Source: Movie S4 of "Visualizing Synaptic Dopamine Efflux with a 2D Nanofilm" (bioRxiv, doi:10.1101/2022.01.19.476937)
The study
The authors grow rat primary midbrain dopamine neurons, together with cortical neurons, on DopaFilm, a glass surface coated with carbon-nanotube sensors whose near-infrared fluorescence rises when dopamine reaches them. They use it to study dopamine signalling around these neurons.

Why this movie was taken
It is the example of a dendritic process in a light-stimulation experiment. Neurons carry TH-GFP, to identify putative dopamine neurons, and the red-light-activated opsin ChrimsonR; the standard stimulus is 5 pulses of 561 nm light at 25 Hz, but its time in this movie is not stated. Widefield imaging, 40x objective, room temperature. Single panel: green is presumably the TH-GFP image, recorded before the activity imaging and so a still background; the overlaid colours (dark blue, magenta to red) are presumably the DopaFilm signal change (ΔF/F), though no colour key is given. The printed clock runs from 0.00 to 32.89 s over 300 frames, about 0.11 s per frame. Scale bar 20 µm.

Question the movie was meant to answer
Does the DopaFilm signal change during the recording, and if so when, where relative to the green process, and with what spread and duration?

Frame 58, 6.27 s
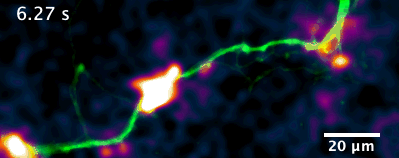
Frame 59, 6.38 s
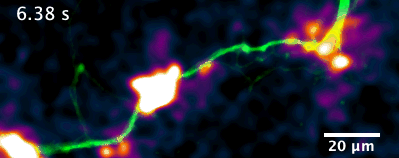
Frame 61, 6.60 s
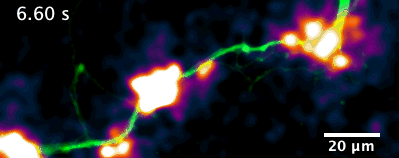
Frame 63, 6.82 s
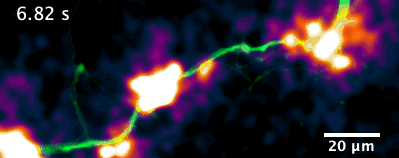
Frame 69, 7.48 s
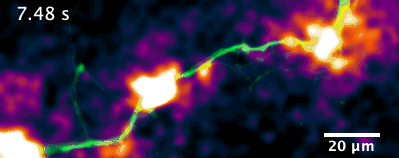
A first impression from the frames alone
Two kinds of small site: one brighter and brief, one dimmer and slow, so peak size alone does not set duration. Seen: the pair beneath the lower bend saturates by frames 61-63 and has fallen well below saturation by frame 69. The similar-sized site beyond the first hotspot is dimmer at frame 61, strongest near frame 69, still distinct at frame 80 and weak by frames 85-86. If every site had the same release pulse, clearance and sensor unbinding, the brighter pair should last at least as long. Inference: the sites differ in release duration, transporter density, confinement against the film or sensor off-rate. Fast axon-like and slow dendrite-like release is one possibility, since the brief pair lies off the process and the slow site lies on it. Dopamine arriving from the nearby large hotspot could also prolong the slow site.

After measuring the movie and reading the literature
One dopamine spot briefly outlasts two brighter neighbours
In one recording of one dendrite, a dimmer dopamine spot held steady for about two seconds while two brighter neighbours were already fading, but after that these three spots faded at similar rates, and dopamine spreading in from larger release areas is a possible but unproven reason.

What cannot be tested comes first: this is one stimulation of one field, with no transporter blocker, no dopamine puff and no repeat, so the cause of any timing difference stays open.

In the movie a dopamine neuron's dendrite lies on a dopamine-sensing film, and at about 6 s several spots light up together. The first reader compared a bright pair under the lower bend with a dimmer spot on the process, and proposed two kinds of site, one brief and one slow.

The visible part is real for these three sites. With colours converted back to signal, both pair sites exceed the display scale around frames 60-66 and are near 0.8 of it by frame 69, while the process site never clips and stays near 0.7-0.8 until about frame 80. Clipping hides the pair's peak, so I also measured its unclipped fringe: it keeps 0.75 of its early signal at frames 75-83, the process site 0.93.

The stronger claim fails. Both begin together, and from frame 69 their time constants agree within error, 5.1-5.8 s. Both lie inside the spread of 113 similarly bright unclipped patches, 0.69-1.05. Of five sites that never clip, three hold their signal and two do not, and a brief one sits beside the process. Duration does vary across the field: three right-hand sites decay faster, 3.2-3.8 s.

I favour, at about even odds, dopamine arriving late from larger hotspots. The ring around the process site rises to 1.36 of its early value, the pair's to 1.09; subtracting the ring turns the plateau into a decay, and a brief transient plus ring fits with R2 0.94. Several measurements count against this. The ring intervals overlap, the ring is not higher at the process site, and a scaled pair trace alone fits with R2 0.89. A site 13.6 um from the hotspot is brief, against 10.5 um for the process site. After subtraction the process still holds more (0.69 against 0.40). Local clearance, longer release, or chance choice of sites remain possible.

The axon-dendrite idea runs against the paper's pooled result, in which dendritic transients are shorter, and no green process is visible under the pair.

The paper shows this field as one averaged trace and one image. It already reports that transients shorten in TTX and lengthen when uptake is blocked, as does its published version. Peak and duration are negatively linked in only one of five other movies. This is a minor instance of known behaviour.

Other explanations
1. Local differences in clearance, confinement or film response (about 20%). For: right-hand sites decay faster (3.2-3.8 s) than the three sites here (5.1-5.8 s), so duration does vary over the field. Against: pair and process tails agree. A generally slow sensor is unlikely: in TTX (S3) median event duration is 0.66 s, though that is another preparation. Needed test: puff and DAT blocker here; not available.
2. Longer or repeated release at the process site (about 15%). For: second hump near frame 78, residual hold after ring subtraction. Against: hump about the size of the noise; a single trial. Needed test: repeat stimulations here; not available as movies.
3. Clipping, small samples and chance choice of sites (about 15%). For: the true pair peak is unknown; cores have 49 pixels; both site types lie inside the spread of 113 patches. Against: the unclipped fringe also fades earlier.
Fast axon-like against slow dendrite-like release: not supported. The pooled data go the other way, FWHM 1.75 s in axons and 0.9 s in dendrites, and the lower-bend upper site beside the process is brief. No green process is seen under the pair at gain 4; a faint or unlabelled one is not excluded.

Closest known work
PMC9363124 (passages opened), the published eLife version, is nearest. Same: duration set by diffusion and transporter clearance; axonal tau_off 3.83 s, in another set 4.38 s rising to 5.70 s with nomifensine; FWHM varies widely in axons and dendrites. What is left as new: only the side-by-side timing of three neighbouring sites in one field. PMC5804147 (passages opened): simulations in which local geometry and uneven DAT change clearance near different release zones; in silico, axon terminals. PMC12776082 and PMC6754207 (not opened; abstracts): somatodendritic release machinery. Six searches returned no paper whose title or opening makes this comparison.

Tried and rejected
Green-overlay bias: rejected by off-green pixels. Clipping as sole cause of the early difference: not supported by the unclipped fringe. Repeated frames: none. Different onset: none. Different tail between pair and process: none found. Movement of the process spot: centroid stays within about 3 px over frames 57-92. Dim-lasts-longer as a rule: patches in this movie give rho -0.63, but patches overlap and early signal is the denominator; the other movies give mixed signs. Distance from the hotspot as a sufficient cause: contradicted by the lower-bend upper site. Values are quantised by the GIF palette.

